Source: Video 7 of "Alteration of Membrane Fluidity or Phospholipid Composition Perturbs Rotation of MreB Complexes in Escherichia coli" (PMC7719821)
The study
The authors film fluorescently tagged MreB, the bacterial actin that is part of the cell-wall-synthesising Rod complex, in live Escherichia coli, and ask how cell and membrane conditions relate to its behaviour.

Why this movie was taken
It belongs to a comparison of one strain grown in two media, rich L broth or poorer M9 with glucose, at 37°C. The strain is RU1558, wild type for phospholipids, making MreB-msfGFP (green; shows where MreB is). Log-phase cells were put on an M9 agarose pad and the objective was heated to 37°C. This file is probably the L-broth cell; the number and medium are inferred from file order, as no label in the frames gives them. Single panel, one cell, fluorescence only. The printed clock, read as minutes:seconds, runs from 00:00 to 01:59; about 13 distinct frames, so roughly 10 s apart. No scale bar.

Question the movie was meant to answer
How is MreB distributed in the cell, does that distribution change over time, and if so in what direction and how fast?

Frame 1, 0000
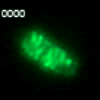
This *E. coli* cell keeps its rod shape by inserting new peptidoglycan along its side wall, work organised by MreB. MreB is a bacterial actin whose ATP-bound subunits form short antiparallel double filaments that bind the inner membrane directly. Through RodZ, MreC and MreD, these filaments are coupled to the Rod complex's synthases, RodA and PBP2. Other work shows that the filaments align close to the direction of greatest membrane curvature and travel around the circumference, at roughly tens of nanometres per second, driven by wall synthesis rather than treadmilling. The movie tests whether MreB-msfGFP behaves this way in a cell probably grown in rich broth.

At the start, MreB is already assembled into many separate patches and short bands along the cylinder. Several bands lie roughly across the long axis, the orientation expected for circumferential insertion, and none forms a continuous helix. Each is probably a cluster of filaments too small to resolve. MreB is sparser in a gap near midcell and at one pole, where a lone focus sits just inside the dim cap; the opposite pole carries a weaker, more even signal. The haze between patches may be unassembled MreB or out-of-focus filaments. Direction and speed cannot be judged from one frame.

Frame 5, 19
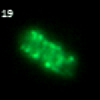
MreB is redistributing around the cylinder within seconds, mostly across the long axis, as expected if filaments travel around the circumference with active Rod complexes. The lone focus near the dim pole moves steadily toward the adjacent flank with little displacement along the cell. Allowing for a slight shift of the whole cell, it crosses about an eighth of the cell's width in 19 s. If this cell is about 1 µm wide, that is 6–7 nm/s, perhaps an underestimate because motion around a curved wall is foreshortened. In the other half, a transverse band shrinks into a focus at the opposite flank, mostly by 9 s, so patches may move in different directions, probably because each cluster follows its own synthases.

Elsewhere, transverse bands fade while foci stand out along both flanks. The cell's edges also become steeper, so focus has probably shifted toward mid-depth, and the brightening of both flanks is weak evidence for movement. The midcell gap partly fills but remains a shallow dip in the same place.

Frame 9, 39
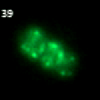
MreB keeps moving across the long axis while each patch follows its own course. In the half with the polar focus, a band beside the dim cap shifts toward the flank the polar focus had approached and brightens, covering nearly a fifth of the cell's width between 29 and 39 s, while another patch brightens at that flank, nearer midcell. Beside the midcell gap, a slightly tilted transverse band stands out inside the cell outline by 39 s. At 29 s only two weak patches lie near its position, about equally far away, one toward each flank. If either is the source, the motion is transverse at up to about 20 nm/s in a 1 µm cell, but which flank it came from cannot be told.

The polar focus fades after reaching the flank and hardly moves further, as expected for filaments passing around the wall out of focus, though disassembly or bleaching would also dim it. A new focus at the opposite flank could have rotated into view or assembled there.

Two foci on that flank stay nearly in place, either stalled or foreshortened at the cell edge. This mixed behaviour argues against a focus change alone.

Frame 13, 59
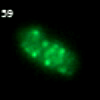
Neighbouring MreB clusters are travelling across the long axis in opposite directions, as expected if each is propelled by its own wall-synthesising Rod complexes. In the half with the polar focus, the brightest patch spreads inward from the flank into a tilted band with separate foci, its peak shifting nearly a fifth of the cell's width in 20 s. The patch beside it, nearer the dim pole, moves outward by about a ninth and condenses at the same flank. These are roughly 9 and 6 nm/s if the cell is 1 µm wide.

The band beside the midcell gap shortens into a focus and moves outward toward the same flank, by about a fifth of the width, or 11 nm/s. Steady travel in this sense would fit an origin nearer the opposite flank, but that link is weak.

Two foci on the opposite flank remain nearly fixed, so the cell is not rolling or drifting enough to carry the other patches. Opposite paths could still share one rotational sense if some clusters lie on the near wall and others on the far wall, which these images do not separate. The polar focus is no longer distinct.

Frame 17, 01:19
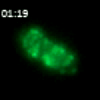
MreB continues to travel mainly across the long axis. In the half that held the polar focus, MreB from the tilted band crosses the cell interior in two successive steps and reaches the opposite flank, where it joins a focus that had hardly moved. If this is one cluster, it crossed about a third of the width in 20 s, or 15-17 nm/s in a 1 µm cell. It extends the inward shift that began at 39 s, giving about half the width in 40 s, the most continuous track so far. Foreshortening and its merging with that focus make this approximate.

The flank foci I called stationary may be parts of longer structures. In the other half, one stays in place while a transverse band comes into view leading inward from it. Near the dim pole, another transverse band emerges from haze, by rotation into view or new assembly. A focus shift toward the near wall could contribute to both.

The midcell gap is still a shallow dip, about 15% below the cell's typical signal, where the outline looks pinched, possibly a division site, though this movie carries no division marker.

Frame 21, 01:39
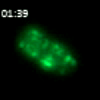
MreB foci shift in opposite projected directions near the two caps. At the dim pole, a weak focus slides in two successive steps toward the flank opposite the brightest patch, covering nearly a third of the cell's width in 20 s, or about 15 nm/s in a 1 µm cell. Its path is oblique, as expected where the cap curves. At the far pole, a faint patch condenses and shifts the opposite way at roughly 6-7 nm/s. Travel along the wall is the likely cause, since any turn of the cell's axis is too slight to carry them this far, but opposite paths could also arise from one rotation seen on the near and far walls.

The transverse band near the dim pole condenses into one focus at the flank, probably by filaments clustering or passing edge-on. Beside it, a broad patch breaks into weaker foci while the brightest patch, on the opposite flank, gains an inner lobe; transfer between them is possible but not traceable.

A faint transverse band lies beside the midcell gap, yet the gap itself is slightly deeper than 10 s earlier. It remains a shallow but persistent dip, so it alone is weak evidence for a division site.

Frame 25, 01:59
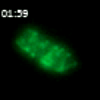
MreB is still being carried around the wall. Near the dim pole, the bright flank focus opens by 01:49 into a transverse band leading inward, and by 01:59 most of the signal lies at the opposite flank, where only a faint patch had been. If this is one cluster, it crossed about two-fifths of the width in 20 s, near 20 nm/s in a 1 µm cell, though that patch may also have grown locally. In the other half, an inner patch reaches the flank by 01:49 and condenses, while its neighbour there hardly moves.

The brightest patch spreads inward by 01:59, its peak falling by about a quarter while its total signal falls only a few per cent. MreB has therefore spread or blurred there rather than been lost. The cell's edges also soften without a fall in total signal, so defocus, not bleaching, probably contributes. The weak polar focus no longer advances.

Over two minutes, MreB stays patchy, without a continuous helix; the midcell gap remains a shallow dip. Its clearest moves are mostly transverse, in both projected directions, at roughly 6–20 nm/s, consistent with independently driven Rod complexes; this movie neither tests that drive nor separates near from far wall.

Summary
*E. coli* keeps its rod shape as MreB filaments on the inner membrane orient Rod complexes, which insert peptidoglycan around the side wall. In other work, that synthesis drives filament movement. Here MreB-msfGFP began as separate patches and short, mostly transverse bands (00:00). By 00:19 a focus near one pole had moved toward a flank and foci stood out along both flanks, partly because focus probably shifted toward mid-depth. Between 00:39 and 00:59 neighbouring clusters shifted in opposite directions while two flank foci stayed put, which argues against whole-cell rolling. From 00:39 to 01:19 the brightest patch appeared to cross about half the cell's width and merge with a focus near the opposite flank. By 01:39 weak foci were moving near both caps. At 01:59 the brightest patch had spread inward with little loss of total signal, and signal near one pole had largely changed flanks. The midcell gap stayed a shallow dip, roughly 8–20% below the cell's typical signal. Total signal fell by about a quarter, mostly steadily, as expected from bleaching; the softening at 01:59 probably includes defocus.

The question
The movie answers partly. Distribution is clear: MreB forms discrete patches, foci and short bands, without a continuous helix, sparser at the caps and in a shallow midcell gap. Change over time is also clear: the pattern in the cell interior is largely replaced within about 40 s, while flank foci persist longer. Direction is fairly well supported: the clearest shifts are across the long axis, in both projected senses, and successive transverse steps line up more often than expected by chance, whereas along-axis steps do not. Near and far walls are not separated, so opposite paths need not mean opposite rotation. Speed is only approximate, about 6–20 nm/s if the cell is 1 µm wide. That range includes the average of about 16 nm/s reported for directed MreB-msfGFP filaments (PMC7089770). There is no scale bar, motion is foreshortened, and 10 s steps leave cluster identities uncertain and may miss faster motion. One cell cannot show a medium effect, and the medium itself is inferred; other work finds *E. coli* MreB speed nearly unchanged between rich and poor media (PMC5467245).

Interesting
1. Two foci on the same flank, one on each side of the pinched midcell, stay nearly fixed from about 00:19 to 01:09 while others move; one is then joined by an arriving cluster, and the other fades at 01:29 and reappears. They could be stalled Rod complexes, MreB held beside a forming septum, or filaments seen edge-on. In other work more than half of bound PBP2 is immobile (PMC7089770). Persistence is fairly certain, cause is not. Test: TIRF with an FtsZ marker, plus mecillinam to block PBP2.

2. Weak foci appear near both caps around 01:39, and recur at the dim one from 00:39, although MreB is generally depleted from poles in other work (PMC6052060). Some filaments may enter the caps, or these may lie at the cap–cylinder border. Moderately sure they are there, unsure of their exact position. Test: 3D imaging with a membrane or pole marker, in normal and anionic-phospholipid-altered strains.

3. The brightest patch gains an inner lobe by 01:39 and spreads by 01:59, as a patch on the opposite flank breaks up. Clusters may merge and split, or filaments may assemble locally; defocus may add to the final spread. Low confidence. Test: one-second imaging with sparse single-molecule labelling, or photoactivation of one cluster.

